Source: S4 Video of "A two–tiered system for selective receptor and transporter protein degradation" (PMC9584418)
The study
The authors use live-cell imaging and organelle biochemistry in budding yeast (Saccharomyces cerevisiae) to ask what happens to plasma membrane receptors and transporters when ESCRT genes, needed for the multivesicular body pathway, are deleted.

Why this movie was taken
It follows a receptor, the G-protein coupled receptor Ste3, in a live vps27Δ cell (lacking an ESCRT-0 component) after heat stress (42°C for 30 minutes, according to the methods), used to promote protein misfolding. Ste3 is tagged with GFP; FM4-64 dye marks vacuole membranes. Imaging is by HILO fluorescence microscopy at 30°C, as a single cross-section about 1 µm into the sample. Three panels show the same field: two inverted grayscale single-channel images (darker means brighter signal) and a colour merge, presumably GFP in green and FM4-64 in red, with overlap yellow. The panels are unlabelled; the left is probably Ste3-GFP and the middle FM4-64, but this is not certain. No clock or scale bar is visible, and the frame interval is not stated.

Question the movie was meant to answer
Where is Ste3-GFP relative to the FM4-64-stained membranes, and do its distribution and the arrangement of these membranes change over time?

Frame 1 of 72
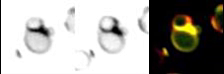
Ste3, the a-factor receptor of MATα yeast, is normally endocytosed and ubiquitinated, and ESCRTs then sort it into intralumenal vesicles. Fusion of the multivesicular body with the vacuole exposes those vesicles to lumenal hydrolases. Vps27 begins this sorting by binding ubiquitinated cargo, so without it, endosomes typically become stacked class E compartments and receptors can reach the vacuole's limiting membrane. The experiment asks where heat-stressed Ste3 goes without ESCRT-0, and whether remodelling vacuole membranes offers another route inward.

Here one cell holds a large vacuole pressed against a smaller one, with a faint third round organelle alongside. Ste3-GFP is concentrated where the two vacuoles meet and in a wedge beside them, strongly overlapping FM4-64. The wedge is probably a class E endosome, although tightly apposed vacuole membranes could contribute to the band. FM4-64 continues along one flank of the smaller vacuole where Ste3 is relatively sparse, so receptor and dye are not distributed identically. Ste3 also weakly outlines the vacuoles, consistent with missorting to their limiting membranes. The large lumen contains dim GFP, which could be protease-resistant GFP from earlier delivery or out-of-focus membrane. Whether these vacuoles are docked or merely neighbours cannot be judged yet.

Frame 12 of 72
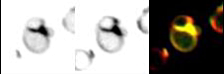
The two vacuoles probably are docked rather than just neighbours: they stay joined along the same broad interface as the pair shifts slightly, and the large vacuole keeps its size and nearly round shape. In wild-type yeast, Rab- and HOPS-dependent tethering flattens apposed vacuoles into a boundary, and SNAREs then drive fusion at its rim. Ste3-GFP stays concentrated along this interface and in the adjoining wedge, so the receptor has no visible net departure into either lumen. The FM4-64-rich, Ste3-poor flank of the smaller vacuole also persists, arguing that the two signals mark stably different membrane domains.

By the latest frame, the band tilts, and its end away from the wedge tapers and seems to stop just short of the vacuoles' outer edge. That could be an early opening at the boundary's rim, but a slight tilt or focal shift would look the same. Both lumens remain separated by the band, so completed fusion is not shown.

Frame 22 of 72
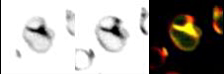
The docked vacuoles are rearranging their contacts without completing fusion. The large vacuole, nearly round before, stretches along an oblique axis until it is about one and a half times as long as wide, with no clear change in the area it fills, and the interface slants and straightens with it. It is therefore being deformed rather than growing, probably by its neighbours or by tension at the contact. The Ste3-rich wedge, blunt before, is drawn into a tail between the large vacuole and the third organelle, which now fits more snugly against them. Faint Ste3-GFP and FM4-64 outline that organelle, so it is probably another small vacuole joining the contact. The deforming wedge suggests pliable membrane filling the junction, whether a class E endosome or stacked boundary membrane.

The possible rim opening is not strengthened: the band's far tip still tapers just inside a nearly continuous outer FM4-64 outline, but the gap does not clearly widen. In wild-type vacuoles, rim fusion can cut the boundary free as an intralumenal fragment, exposing its proteins to hydrolases. Here the band still spans the two lumens, so Ste3 internalisation is not yet shown.

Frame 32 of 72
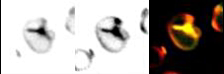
The vacuole pair remains docked, with only a weak hint of opening at the boundary's rim away from the wedge. The Ste3-rich band swings flatter, and by the latest frame its free tip ends more bluntly, with slightly paler membrane between it and the outer outline. The dip in FM4-64 there is very shallow, and the band met the outline just before, so a boundary tilting out of this optical section is as likely as a pore. Ste3-GFP remains in the band and wedge, so nothing has been released into the lumen.

The large vacuole's free flank briefly dents inward, giving it a waist, and then straightens. The notch between the two vacuoles smooths into one continuous FM4-64 curve, which could reflect joined outer membranes but could equally follow from this flexing. The vacuole membrane is evidently slack enough to buckle, probably under pressure from the crowded cell.

The FM4-64-rich flank of the smaller vacuole condenses into a rounder, denser patch and gains some Ste3-GFP. That softens my earlier claim of stably different domains: membrane may be exchanging with the wedge, or an endosome may be moving into focus. The third organelle stays attached but separate.

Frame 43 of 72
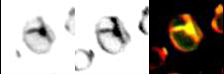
The vacuoles appear to be still docked, with their boundary reaching the outer membrane again. The Ste3-rich band, which ended short of the edge, now bows gently and meets the FM4-64 outline opposite the wedge. This weakens my reading of a rim opening: the gap was more likely a tilted boundary leaving the optical section, although a partial opening outside this plane remains possible.

Ste3-GFP in the band first brightens and then falls by about a fifth, ending close to where the interval began, while the wedge stays at the display's ceiling and becomes more compact. FM4-64 in the band also drops at the end, so less boundary membrane probably lies in focus; selective loss of receptor is not needed to explain it. Neither lumen clearly gains GFP, so the fading is not evidence of Ste3 internalisation.

Late in the interval, the third organelle flattens from a round bulge into a long sliver against the wedge and the smaller vacuole's flank. There, the FM4-64-rich patch stretches into a strand continuous with the wedge at this resolution. The cluster is tightening its contacts, but the organelle's outline persists, so it has not visibly fused.

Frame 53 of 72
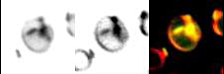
The docked vacuoles may be starting to open around the rim of their boundary, but their contents have not visibly mixed. Until late in the interval the Ste3-rich band still reaches the outer membrane. Then, in the last new exposure, it becomes a shorter bar with a gap at its far end and a fainter junction with the wedge. At the same time the angular pair rounds into a nearly circular profile, as could happen when two vacuoles merge and their membranes relax. This revives the rim-opening reading I had weakened, yet it rests on a single exposure. The large vacuole still holds clearly more diffuse GFP than the smaller one, whereas an open pore should let soluble lumenal GFP even out.

The bar could be a boundary fragment being cut free into the lumen with its Ste3-GFP, but a link to the wedge remains, and rotation of the cluster could also carry the boundary's edges out of the section.

The wedge loses its sharp outline and spreads toward the third organelle, whose separate sliver is now hard to distinguish. That may be membrane loosening or moving out of focus. The lumen does not clearly gain diffuse GFP, so degradation is not shown.

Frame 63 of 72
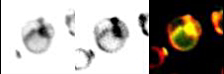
The two vacuoles are still docked and probably unfused. The boundary that looked like a short bar again reaches the outer membrane. It re-forms early in the interval and then stays as a curved band, bulging toward the smaller vacuole as the large one rounds up. A cut fragment would not be expected to reattach, so the opening suspected before was more likely a boundary tilted partly out of the section. At its other end the band still runs into the wedge, but through a junction fainter than before, most clearly in FM4-64, so that contact is narrowing or leaving the plane.

The lumens support continued separation. The large vacuole keeps up to about twice the diffuse GFP of the smaller one across the band, whereas an open fusion pore should let soluble lumenal GFP mix. Any slight rise in the large lumen is too small to show Ste3 degradation, particularly as the neighbouring cells also look brighter.

The third organelle regains a rounded outline beside the wedge, so it too had not merged. The wedge remains the most Ste3-rich membrane, compact and overlapping FM4-64, consistent with receptor held in a class E endosome.

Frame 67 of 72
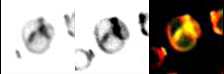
The boundary between the vacuoles swings into a steeper position and its contact with the wedge thins further, which may be a break at that end. The curved band becomes a short, straight bar, richer in Ste3-GFP and FM4-64, and the signal between its inner end and the wedge falls to a little over half that of the bar. This junction was already faint, so the change deepens an existing thinning. The outer end still runs into the outer membrane without a gap in FM4-64.

As the bar swings, the smaller vacuole's profile widens and the large one's shrinks by about a sixth. Rotation of the docked pair, or a boundary pivoting on its outer contact, would explain this without fusion. The large vacuole's diffuse GFP dims toward the level of the smaller vacuole, as expected if a pore lets their contents mix, but the two lumens came about as close around frame 22, when the boundary was plainly intact. The pair may be opening, but this exposure alone cannot show it.

The wedge keeps most of the Ste3 and sends a sharper arm between the large vacuole and the third organelle, which remains separate. Neither Ste3 release nor its degradation is shown.

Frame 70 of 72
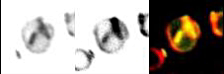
The boundary now stands as a bar that looks free at both ends in this plane, which is how a boundary fragment cut out by rim fusion could appear, but the two vacuoles' contents still look different. The end that ran into the outer membrane has pulled inward and become blunt, although only a shallow dip in signal separates it from that membrane, close to the limit of resolution. The gap to the wedge persists. Ste3-GFP and FM4-64 both stay in the bar, so receptor and membrane move together.

The large vacuole again holds nearly twice the diffuse GFP of the smaller one, about the difference seen before the bar formed. Free mixing through an open pore should have removed it, unless much of this haze is out-of-focus membrane. The previous dimming therefore was not lasting evidence of fusion.

The wedge's Ste3-GFP falls by about a fifth and narrows to a strand, leaving the bar at least as bright, so my statement that the wedge keeps most of the receptor no longer clearly holds. Transfer is not shown: part of the wedge may have left focus. The neighbouring cells' Ste3 patches barely change, which argues against bleaching or a whole-field focal shift, but not against this cluster rotating. Detachment of the bar is possible, not proven, and degradation remains unseen.

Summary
Yeast vacuoles dock along flattened boundary membranes. In wild-type cells, fusion around the rim can cut this boundary into the lumen, where hydrolases destroy its proteins (PMC6299085), so a receptor held there could be degraded without ESCRTs. In this vps27Δ cell, Ste3-GFP concentrates from frame 1 in the boundary between a large and a small vacuole and in an adjoining wedge, probably a class E endosome. It outlines the vacuoles only weakly.

The large vacuole elongates by frame 22, buckles briefly at frame 25, and rounds up again by frame 63. The boundary spans the pair at frame 43, looks like a bar at frame 53, and reaches the outer membrane again from frame 56, so that apparent opening was probably a tilted boundary. Its junction with the wedge stays thin from frame 53. By frame 67 it has swung into a steeper bar, and by frame 70 both ends look free in this plane. Rim fusion releasing a receptor-bearing fragment is possible, but the two lumens still differ in GFP and no breakdown is seen. The third organelle remains distinct. Times are frame numbers because the interval is unknown; the 72 frames hold only 21 different exposures, so each late stage is a single exposure.

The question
The movie answers partly. Ste3-GFP overlaps FM4-64 most strongly in the vacuole boundary and wedge (frames 1, 22, 43), assuming the left panel is Ste3, and is sparse on an FM4-64-rich flank of the small vacuole. Both the membranes and the receptor rearrange: the wedge's Ste3 dims and narrows, and the boundary ends as a Ste3-bearing bar (frames 63 and 70). This is compatible with ESCRT-independent internalisation by vacuole fusion. It is not proof, because one optical section cannot exclude attachment above or below, and the bar at frame 53 did not last. In a companion movie of a vps27Δ cell carrying Mup1-GFP, the boundary folds well into the lumen and disappears, leaving one ring; this movie ends before any such outcome. Degradation, and any effect of heat stress or of losing Vps27, cannot be judged without controls.

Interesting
1. The wedge loses about a quarter of its Ste3-GFP between frames 63 and 70 while its FM4-64 stays at the display's ceiling and neighbouring Ste3 patches hold steady. General bleaching is therefore unlikely; receptor may leave a persisting membrane, the wedge may tilt out of focus, or GFP may be quenched in an acidic lumen. Confidence in the loss is moderate, and low in its cause. Test with a pH-insensitive tag, rapid z-stacks and photoconversion of wedge Ste3.

2. The large vacuole holds more diffuse GFP than the small one throughout, nearly twofold even at frame 70 when the boundary looks cut free. Either no pore has opened, or the haze is not freely mixing lumenal GFP. Confidence in the difference is moderate, and low in its meaning, since it fluctuates with focus (it narrows at frames 22 and 67). Test with a photoactivatable lumenal marker and rapid z-stacks.

3. One partly visible neighbouring vacuole shows an FM4-64 ring with Ste3-GFP almost confined to one patch beside it, whereas the central pair and another neighbour carry weak Ste3 on their outlines. Cells may differ in how much receptor escapes endosomes to the vacuole membrane. Confidence is low, with two partial neighbours. Test by scoring many cells with an endosomal marker, with and without heat stress.

